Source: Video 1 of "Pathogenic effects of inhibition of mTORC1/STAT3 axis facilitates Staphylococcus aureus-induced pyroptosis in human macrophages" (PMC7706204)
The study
The authors infect human macrophages with the bacterium Staphylococcus aureus, examine how the cells respond to it, and test whether mTORC1 and STAT3 signalling play a part, using inhibitors. The macrophages are made from the THP-1 human leukaemia cell line, differentiated with PMA and then treated with IFN-γ and LPS to give the M1 type.

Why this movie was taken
It is the live/dead imaging assay of infected macrophages, with no inhibitor mentioned. Bacteria were added at 25 per macrophage; the caption gives 3 h of infection, but does not make clear whether filming covers those 3 h or follows them. Cells were incubated with calcein AM (green, live-cell indicator) and propidium iodide (red, dead-cell indicator). Bacteria are not said to be labelled. One field, both colours overlaid, fluorescence on a Nikon TI-E live-cell system. No clock or scale bar is visible in the frames supplied; frame interval and total duration are not stated.

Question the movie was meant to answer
Does the live/dead staining of macrophages change over time with S. aureus infection, and if so, how and in which cells?

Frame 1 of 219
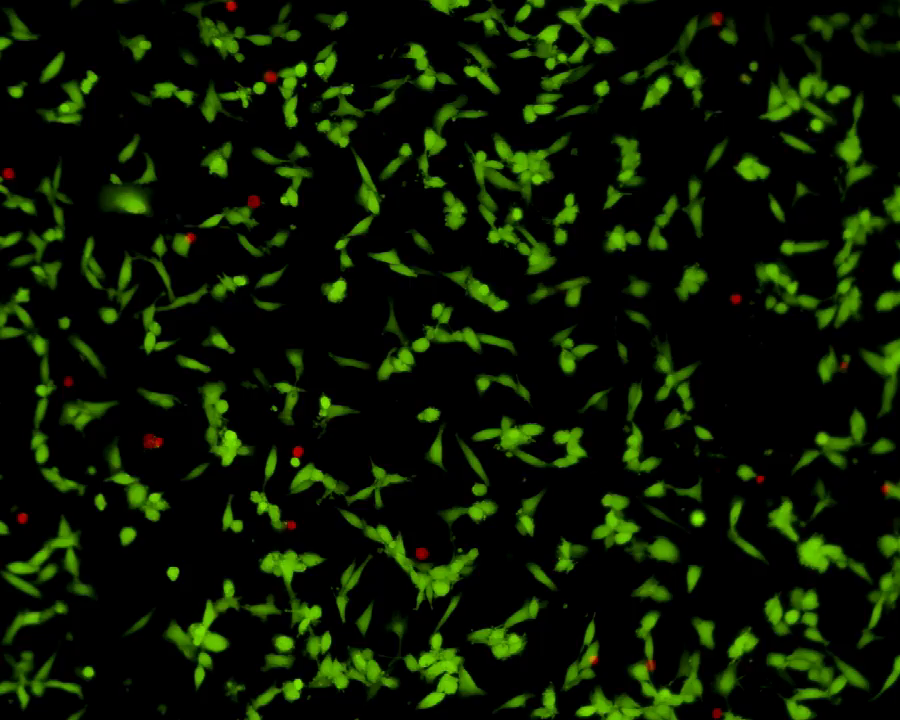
These are THP-1 macrophages polarised to the M1 type with IFN-γ and LPS, a state geared toward engulfing and killing bacteria. A macrophage normally takes S. aureus into phagosomes and attacks it with acid, oxidants and enzymes. In other work, S. aureus survives inside such cells and damages membranes with pore-forming toxins, and the macrophage can also activate its own death programmes. The bacteria are unlabelled here, so their uptake cannot be followed.

The two dyes report on the plasma membrane. Esterases in a living cell convert calcein AM to fluorescent calcein, which an intact membrane retains; propidium iodide (PI) enters only once the membrane is breached, and then binds nucleic acids. A dying cell should therefore lose calcein and gain PI, and the order and speed of that exchange bear on how it dies.

At this point nearly all the macrophages are intact. Hundreds retain calcein, many spread as spindles or with thin processes, others rounded or clustered, as adherent THP-1 macrophages often are. Only about twenty PI-positive bodies are scattered among them, mostly compact, roughly nucleus-sized and without calcein, so probably the condensed nuclei of cells already dead. Whether infection killed them or they died during differentiation cannot be told from one frame.

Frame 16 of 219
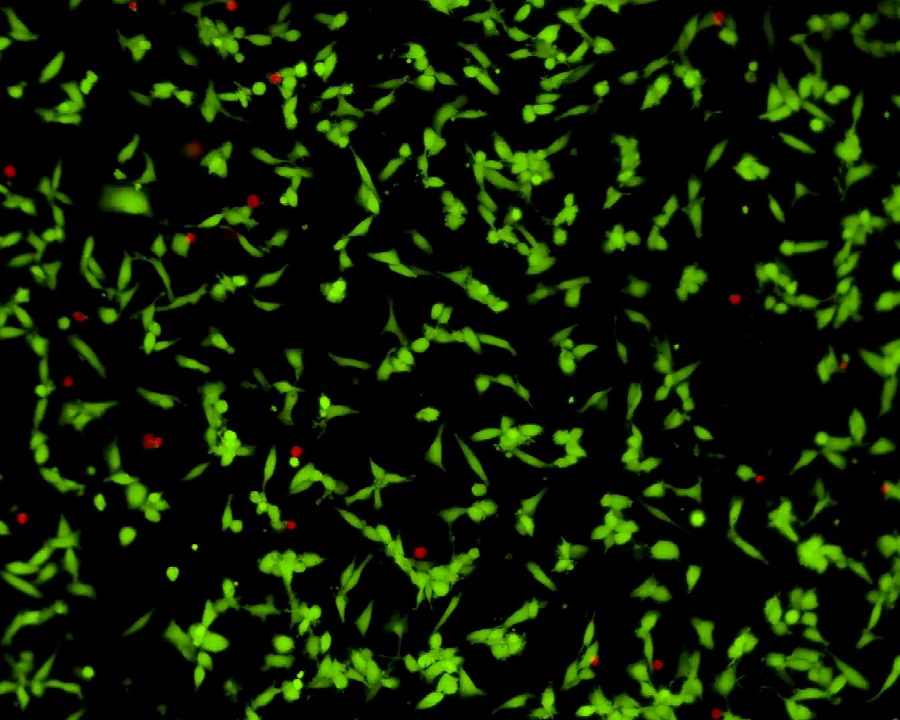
Nearly all the macrophages still hold their membranes intact, but at least two attached cells already fail in place. A small cell beside a broad macrophage in the lower right, and another in a cluster near the upper right corner, lose much of their calcein while their neighbours brighten; the second shows only a trace of PI so far. The broad neighbour keeps its calcein but starts to draw in its margin. These are too few to tell early killing by S. aureus from cells damaged before or during staining. There is no widespread rounding, blebbing or leak.

Calcein grows steadily brighter in the intact cells, by nearly a fifth, which probably means esterases are still converting dye, although a change in exposure or display could do the same.

The few additional PI-positive bodies are a separate matter. They appear in gaps where no calcein-filled cell had been, and one is blurred as if above the focal plane, so they are probably loose, already dead cells drifting or settling in.

Small calcein-bright particles also appear between the cells, at least one of them drifting. They could be sealed cell fragments or vesicles that retained dye; bacterial clumps that converted calcein AM are possible but cannot be identified here.

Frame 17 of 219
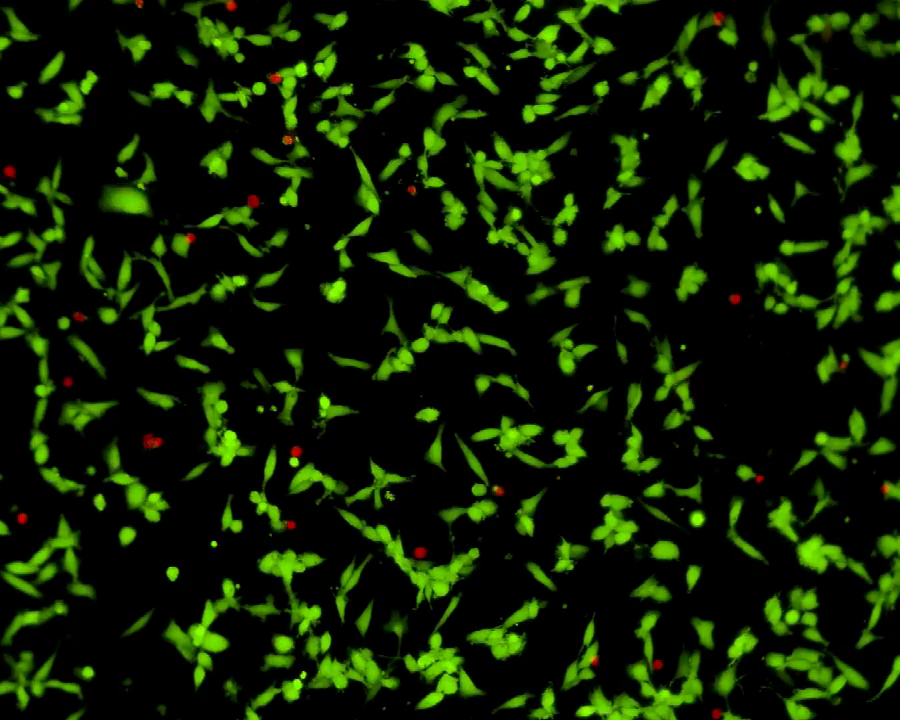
Nearly all attached macrophages still keep their membranes sealed: they retain calcein, shape and position. One exception is the small cell in the cluster near the upper right corner that had already lost calcein; it now takes up weak PI in place, so its membrane is open. Its companions stay filled, which makes this an individual death rather than a shared leak.

The other changes are in loose material. Three PI-positive bodies appear in gaps where no calcein-filled cell lay just before, while a blurred PI body and a faint one beside neighbouring cells vanish. Several small calcein-bright particles also shift, many in roughly the same direction, as if carried by the medium. This strengthens the view that dead cells and fragments are drifting and settling, so most of the rise in PI bodies does not measure new killing among the attached cells.

The newcomers differ from most earlier PI bodies in carrying calcein patches around or beside the PI signal. They are probably recently permeabilised cells with some dye still held in sealed blebs or organelles, though a dead nucleus stuck to a calcein-loaded fragment would look the same. Nothing here shows whether S. aureus caused those deaths.

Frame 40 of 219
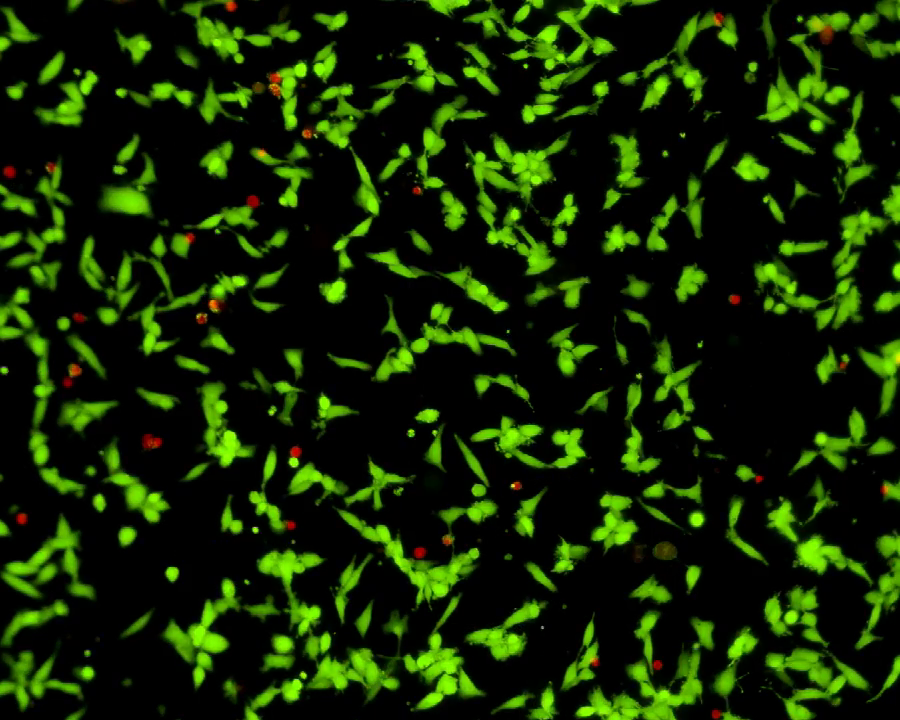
Nearly all the attached macrophages still hold their membranes sealed, but several more now fail, and not all in the same way. The broad cell in the lower part of the field first draws in its edges and rounds up, its area falling by about a sixth, and only then loses most of its calcein over two or three successive images and becomes a dim, grainy remnant with weak PI. The faint PI body beside it is the small neighbour that had faded earlier. A slender cell near the upper edge fades without clear PI so far. A rounded cell next to an older PI body loses nearly three quarters of its calcein between two images and shows PI at once.

Retaining an outline without visible fragmentation fits a membrane breach, as in lytic death. Pore-forming toxins or the macrophage's own death machinery could cause it, and these few cells cannot separate the two.

Most of the other new PI-positive bodies carry calcein patches and appear in gaps or against intact neighbours. At least two arrive blurred, shift and then sharpen, as expected of cells settling from the medium, so arrivals still contribute most of the rising PI count. Another PI spot now overlies a calcein-filled spindle cell; whether that cell is leaking or merely covered is unclear.

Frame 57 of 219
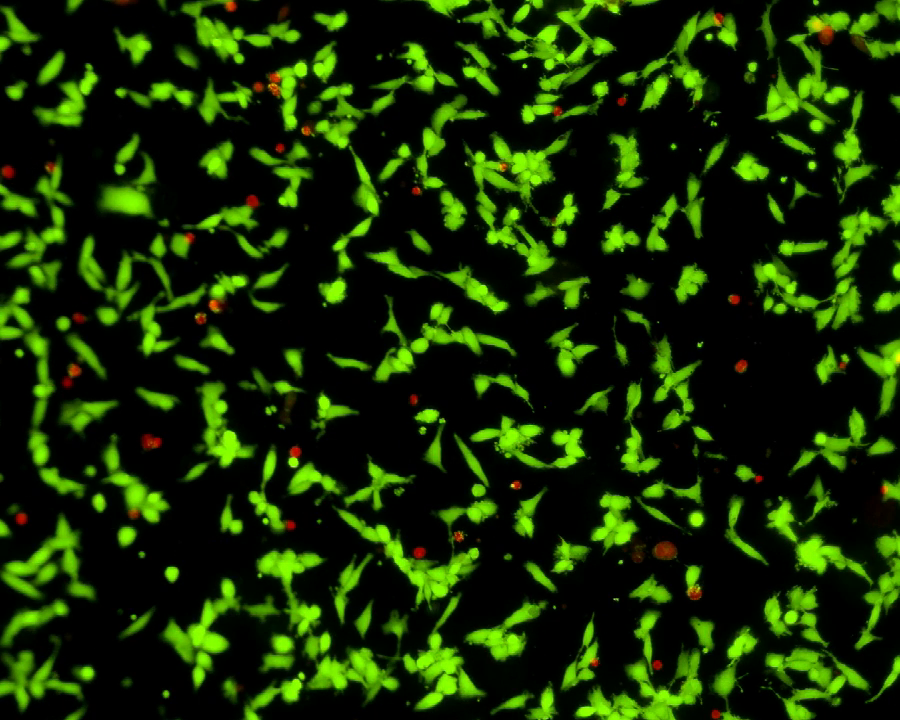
More attached macrophages fail in place. A spindle-shaped cell, left of centre beside small calcein-bright fragments, loses most of its calcein over two successive images, and only afterwards does a weak PI signal build up along its faint, still elongated outline. A cell in the group near the upper right corner fades slowly and then stains in the same order. The broad cell noted earlier does likewise: its dim remnant now stains clearly with PI, supporting a true membrane breach. Calcein probably escapes through the first lesions, while PI signal builds more slowly as dye enters and binds nucleic acid. Keeping the cell outline without obvious fragmentation suggests lytic death, but toxin pores and host-driven pyroptosis or necroptosis would look alike here.

Such deaths remain rare, about seven in place so far, although two more cells, in a left-hand group and at the end of a row left of centre, have just begun to dim. Nearly all the others keep calcein and shape. The PI-positive bodies have doubled to about forty since the first frame. Several with calcein patches appear in gaps or against intact cells, and one moves from beside a rounded cell to a neighbouring cluster, so loose dead cells still contribute most of the rise.

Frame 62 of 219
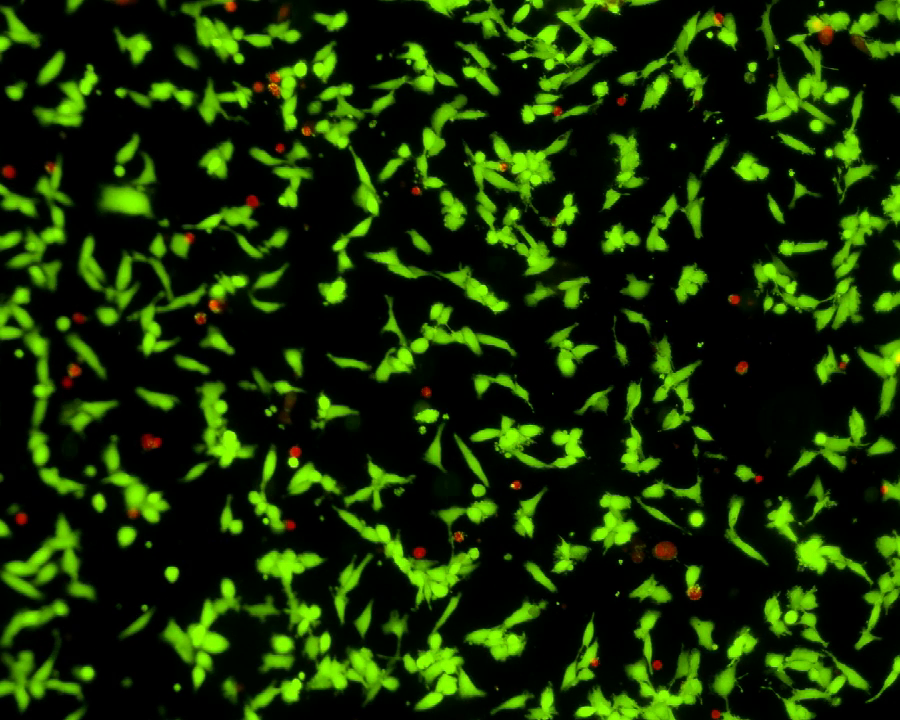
Almost all attached macrophages hold steady, but the two that had begun to dim lose more calcein: one in a group near the left edge and one at the end of a row left of centre. Neither shows clear PI yet, so they sit in the same early, leaking stage that other dying cells passed through. The earlier failed cells remain as dim, PI-stained outlines, which fits irreversible membrane failure without resealing. Membrane failure is therefore still sporadic among these infected cells, rather than a synchronous wave.

What moves is loose. A PI-positive body near the middle of the field, a small rounded calcein-retaining cell and several calcein-bright particles all shift a similar short way in the same direction, while neighbouring attached cells and most other PI bodies stay put. The shared direction points to flow in the medium rather than crawling. The rounded cell ends up beside a cluster with its calcein intact, so at least one loosely attached cell is probably still alive, and detachment alone does not mean death. Faint calcein haze in some gaps probably comes from other material floating above focus.

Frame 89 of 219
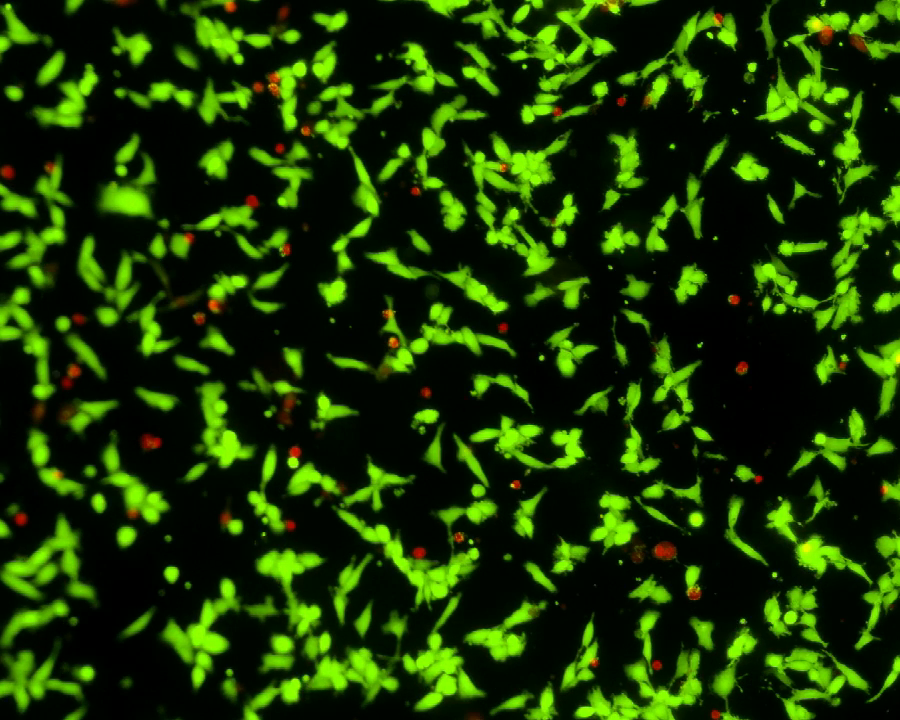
Membrane failure among the attached macrophages is becoming more frequent: about eight more lose calcein in place, roughly as many as in all the earlier frames together. Most are in the left half of the field, including a spindle-shaped cell beside a rounded one, one at the far left edge and two thin, crossing cells that fade together. Two cells already dim, in a left-hand group and a row left of centre, now take up PI, so dimming was indeed the start of their deaths.

The spindle cell keeps the usual order, dimming first and staining with PI in the next image, while its rounded neighbour stays sealed. Neighbours failing independently suggests that each cell reaches its own threshold, perhaps through differing bacterial load, toxin exposure or death signalling, none of which is visible. The earlier failed spindle stains more strongly, as PI continues to reach nucleic acid.

Loose PI bodies with calcein patches still arrive and shift, but most macrophages remain intact.

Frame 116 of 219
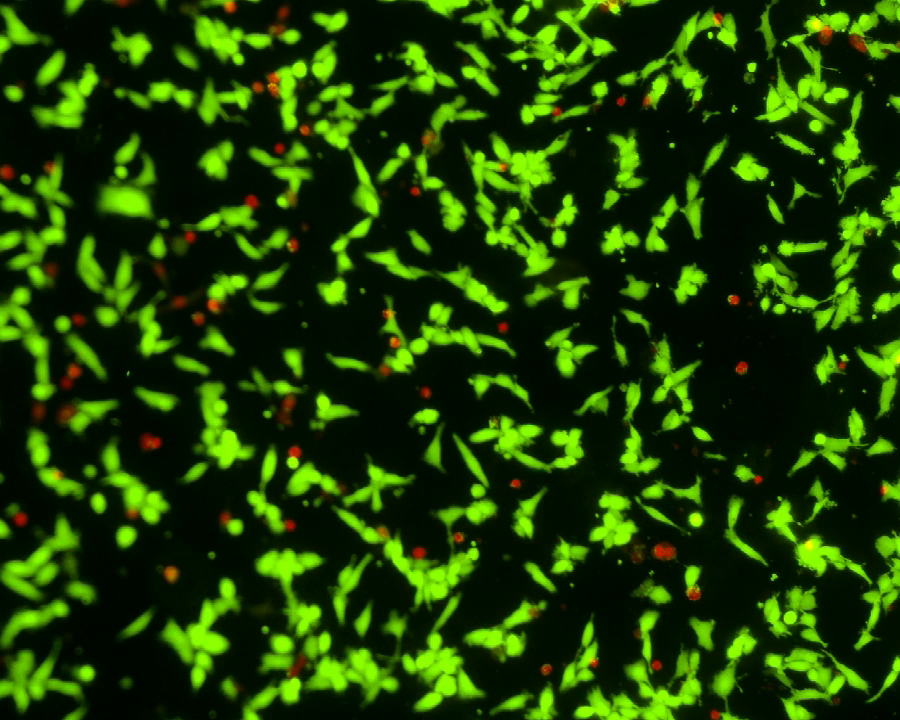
Sporadic membrane failure continues, with about nine more attached or resting macrophages losing calcein and gaining PI or turning dim, while the great majority stay sealed. An isolated rounded cell at lower left goes from calcein-filled to a mixed calcein and PI signal between two images, without fragmenting or moving. In a touching pair in the upper middle, one cell fades and stains together, and its partner dims one image later, still without clear PI. One cell in a row in the lower middle now stains, and another, near the large PI body at lower right, has only reached the dim, grainy stage. The rod-shaped PI body now in the dense group at lower left is not one of its members dying; it lay over a different cell shortly before and has drifted in.

Not every cell leaks at the same speed: the cell beside a PI body at left fades gradually without clear PI of its own, perhaps because its lesions are small or partly repaired. In the earlier failed spindles, PI now concentrates in compact spots within faint outlines, as expected if it is binding nuclear DNA. The slightly brighter background could be calcein released into the medium, though altered display or dye conversion outside cells would look similar.

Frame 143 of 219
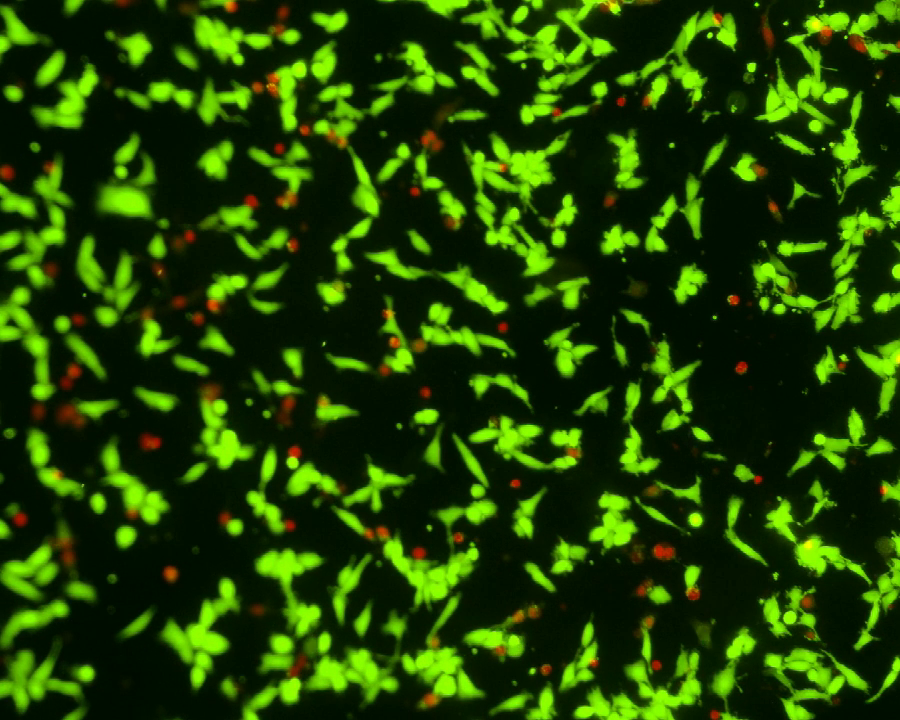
Membrane failure among the attached macrophages is now clearly accelerating: at least eighteen lose calcein over this interval, against eight or nine in each of the two previous intervals of about the same length. They are scattered across the field. A long spindle near the upper right edge and a small one below it become PI-stained outlines, and a cell in a central cluster dims and turns grainy before gaining PI. The grainy cell near the large PI body at lower right now stains too, so that stage was indeed an early step of death. A star-shaped cell at lower right has only dimmed so far.

Some new deaths adjoin PI-positive cells, as in the lower middle, but many are isolated and most neighbours stay sealed, so spread by contact is not evident. The rise would fit accumulating toxin or more cells reaching their own death threshold, though without an uninfected control, dye or light stress cannot be excluded. Faint round haloes last for one image each, in gaps as well as beside cells, so they are more likely material floating above focus than swollen cells.

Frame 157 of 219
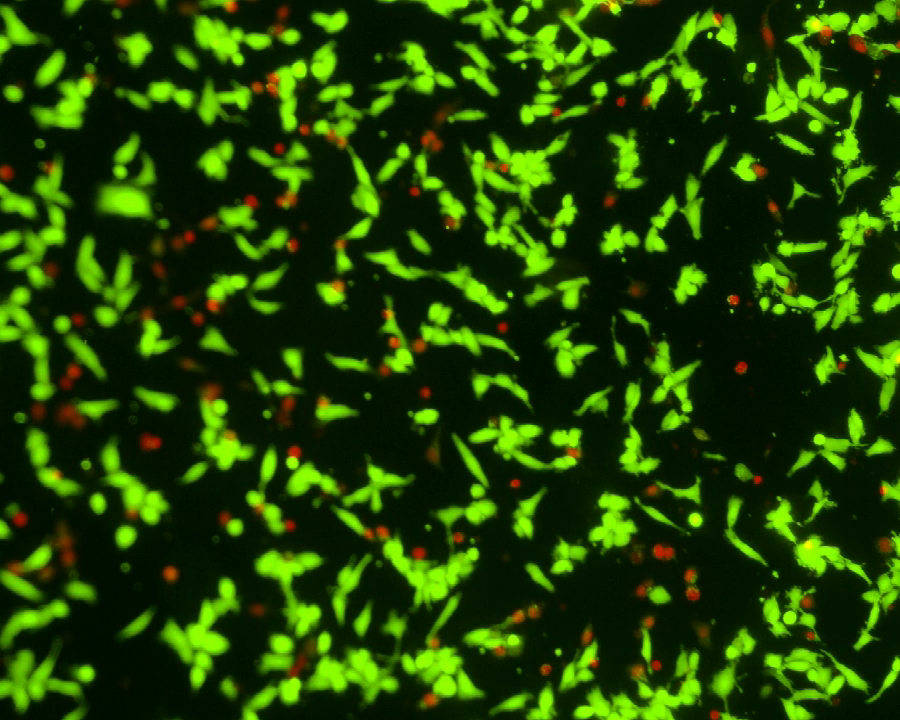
Membrane failure continues at the faster pace: about ten attached macrophages lose calcein over three images, much the same rate as just before, and the PI-positive bodies rise from about ninety to a hundred and ten as cells that had already leaked go on to stain. The great majority stay sealed. A small isolated spindle at left is fully calcein-filled, then drops to a faint outline between two images and stains weakly with PI soon after. A triangular cell near the middle and several in the lower-left group follow a similar course. Individual deaths are therefore quick, most of the calcein going between one image and the next, even though the population fails gradually, as expected if cells cross a lytic threshold at different times.

The star-shaped cell and the grainy cell right of centre, previously only dim, now show PI, again supporting calcein loss as the early step. Others, near the small PI body at right, have newly become dim and grainy, and may be next.

The large halo near the upper right has vanished without leaving a PI-stained body, so it was more likely floating material than a dying attached cell. Bacterial cause remains unproven here.

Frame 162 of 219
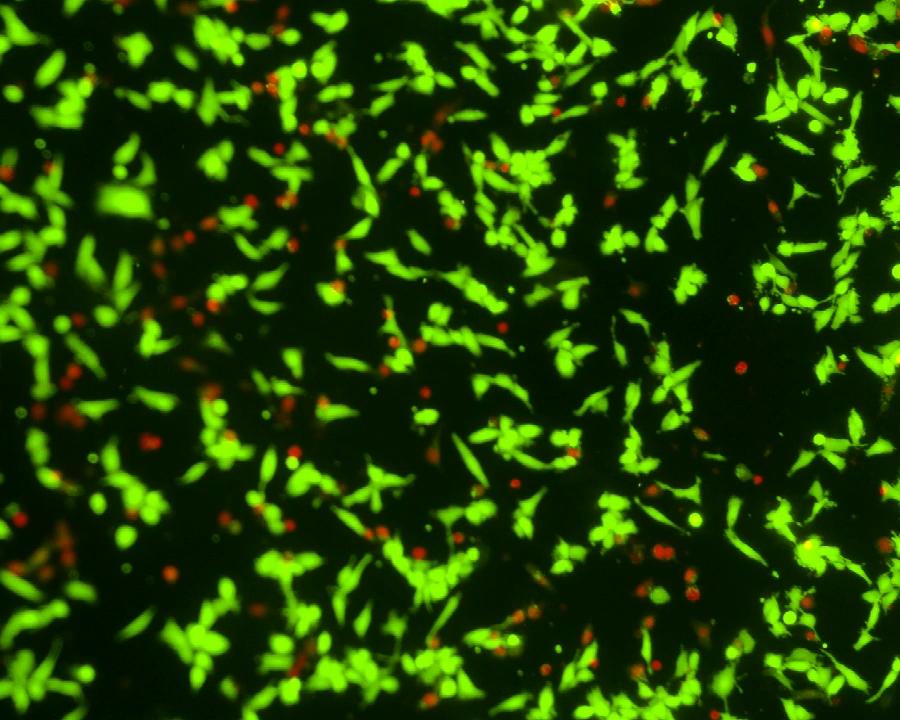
Attached macrophages fail one by one but faster: about ten lose most of their calcein in a single step between images, as many as in the three steps before, while the great majority stay sealed. An isolated triangular cell in the left half fades to a faint outline with no clear PI yet, and a rounded cell beside a PI body further down dims in place. A spindle at lower left and another in the lower middle already show mixed, weak calcein and PI. The dim cell right of centre noted earlier now stains more strongly, as expected if PI keeps entering after small calcein has escaped. These cells keep their general outlines, which still favours lysis, and intact cells lie close to several of them.

The movie shows each image for five frames, which is why even loose particles stand still in between. Calcein loss that looks instantaneous could therefore unfold gradually during the unknown time between images.

